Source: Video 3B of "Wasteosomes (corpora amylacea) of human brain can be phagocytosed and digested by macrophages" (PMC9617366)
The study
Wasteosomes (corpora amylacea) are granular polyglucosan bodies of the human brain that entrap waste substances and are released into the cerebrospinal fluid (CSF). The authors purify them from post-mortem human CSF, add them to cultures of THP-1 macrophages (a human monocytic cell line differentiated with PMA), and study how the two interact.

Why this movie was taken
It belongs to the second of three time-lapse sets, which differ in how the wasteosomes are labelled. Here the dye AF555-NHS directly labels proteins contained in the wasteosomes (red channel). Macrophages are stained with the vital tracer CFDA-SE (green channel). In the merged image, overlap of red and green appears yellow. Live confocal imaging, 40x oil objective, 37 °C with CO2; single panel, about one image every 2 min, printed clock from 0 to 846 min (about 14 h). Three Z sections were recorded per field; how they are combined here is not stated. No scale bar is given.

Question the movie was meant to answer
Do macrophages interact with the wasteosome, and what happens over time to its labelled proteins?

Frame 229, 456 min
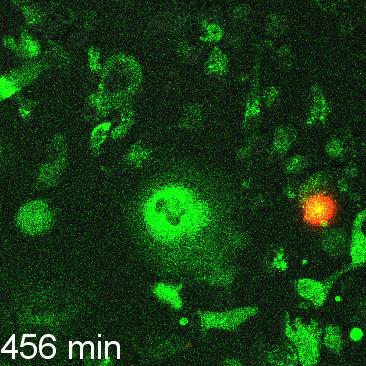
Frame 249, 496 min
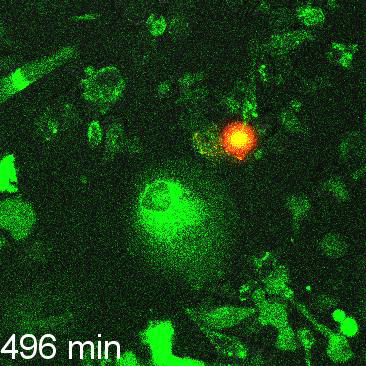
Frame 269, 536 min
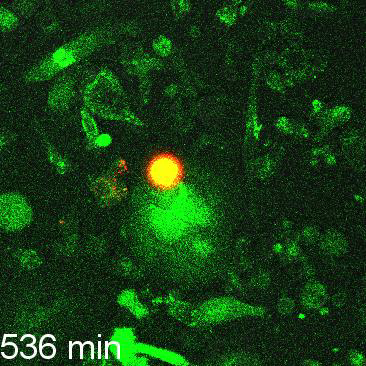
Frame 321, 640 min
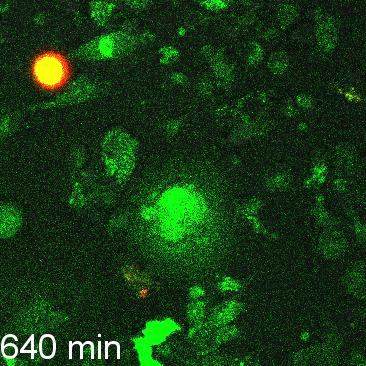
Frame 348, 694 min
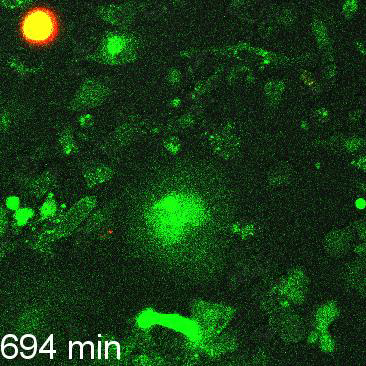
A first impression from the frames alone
The carrier seems to hold two kinds of grain: an AF555-rich cluster at one edge and mixed-label grains over the cell. Seen: at 536 and 554 min an AF555-dominant cluster or chain lies at one edge while the remaining cell area has fainter grains with both labels. A similar separation appears at 628 and 640 min, and around 604 min the visible cluster is almost purely AF555. Inference: the edge cluster could be material still outside or in a trailing process, and the mixed grains internalised vesicles. Alternatively the two could be endosomal stages. Known: fluorescein dims in acid, so a low CFDA-SE signal could also mean acidic compartments. Either reading would reveal steps of processing that the total AF555 signal hides.

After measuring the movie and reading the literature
One macrophage trails a bright waste clump
In this movie one macrophage that lets go of a labelled brain waste body keeps a bright clump of its protein at its trailing end for about two and a half hours, while fainter labelled grains fill its main body; other label-carrying macrophages do not consistently show this.

The decisive tests, a surface quench and acid or endosome markers, cannot be run on this movie, and the only other AF555 movie does not repeat the rear position. What follows therefore concerns one cell.

In that cell the reader's separation is real. After releasing the wasteosome around frame 269, it carries a bright AF555 cluster at one end and dimmer grains over its body. The red measure is blind to green-only cells. The cluster has about four times the AF of the body and about 40% less CFDA-SE. Pixel values form one continuous distribution, so these are two places, not two proven grain classes, and compression forbids strict per-grain ratios.

The cluster points away from travel in 3 of 3 legs taken in different directions, 165-174 degrees. This survives three thresholds and a body outline drawn from green alone. The first leg would be trivial, because the cell was leaving the wasteosome; the later two are not.

Label lies on the cell side of the wasteosome before release, at 15-28 against under 3 on the opposite side and in pre-contact frames. A bright knob, then a string, runs over the wasteosome at frames 258-268 and comes free as the cluster. I infer that grains were acquired during contact and a last, larger portion was torn off and towed. Free-looking red specks have the cluster's colour. That suits bound fragments, and it means the residual green in the cluster is no evidence for cytoplasm around it.

Repeats are few. In Video 2B, with ConA label, a compact lump leaves with a mixed-grain macrophage and usually trails it for more than four hours, but only 74-85% of scored points are rearward and it leads on reversal. In Video 3A the brightest label shows no lasting rear position (median 100 degrees, n=89) and grains spread over the cell. Three later mixed-label sightings in the main movie show no AF-rich cluster. Videos 2A and 4B show none in sampled frames.

The paper reports surface spots and suggests antigen presentation; Fig. 3B shows the edge cluster without comment. Direct capture would explain it without digestion and re-display. A rear lysosome pool, known in dendritic cells, is the main rival; acid dimming of CFDA is unnecessary but not excluded. Biting by macrophages is known. This is a modest new case, resting on one cell here and one elsewhere.

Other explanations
1. Internal rear pool of phagosomes/lysosomes, with small vesicles in the body. About 20%. For: dendritic cells have a large rear lysosome cluster (PMC8487646). Against: the cluster arises at the wasteosome, sits beyond a neck, and has the colour of free specks. No marker test is possible.
2. Two endosomal stages, acid dimming CFDA. About 8%. For: CFDA is lower in the cluster. Against: the same low CFDA is found in specks with no visible cell, so acid is not needed. Not excluded.
3. Processed antigen displayed on the surface (authors). About 5%. A surface location fits, but the cluster can be followed from the wasteosome, so digestion and re-display are not required for it.
4. Free debris picked up from the dish rather than torn from this wasteosome. About 5%. For: AF-rich specks exist from frame 217. Against: the string over the wasteosome before separation.
5. Colour, bleed-through or focus artefact. About 2%. Against: AF-blind green cells, persistence, rotation with travel.

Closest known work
Nearest: PMC9617366 (opened, source): erosion, spots incorporated, surface spots, exchange between cells. Left as new: the spatial division in one carrier, its rear position, and the order of appearance.
PMC12716991 (opened, passages): macrophages take small internalised bites of opsonized cells and vesicles. Same: partial uptake as puncta. Differs: soft membrane targets; no trailing clump in the passages read.
PMC8487646 (opened, passages): lysosome cluster at the rear of migrating dendritic cells. Same: rear cargo. Differs: internal lysosomes, no target fragment.
PMC2671458, PMC3131241 (abstracts only): membrane domains gather in the leukocyte uropod; differs in cargo.
Six searches returned no towed wasteosome fragment; this is not proof of absence.

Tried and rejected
Two intensity classes of grain: pooled AF is continuous. Background or bleed-through as the cause of the cluster. CFDA above background as proof of cytoplasm in the cluster: withdrawn, free-looking specks give similar values. Rear position as a general rule: rejected by Video 3A and not seen in D, E, F. D, E and F were measured in only 3, 1 and 1 frames and may be the same cell, so they are weak negatives. Conversion of cluster into body grains: not testable, as the cell shrinks, leaves focus and overlaps others after frame 340. Video 2B tracking worked in 48 of 70 sampled frames, so that repeat is mainly visual. 'First' carrier: AF-rich specks exist from frame 217 without a visible cell, so 'first' is unsafe. Tests that could not be run: surface quench, LysoTracker/LAMP1/EEA1, polarity marker, raw channels.

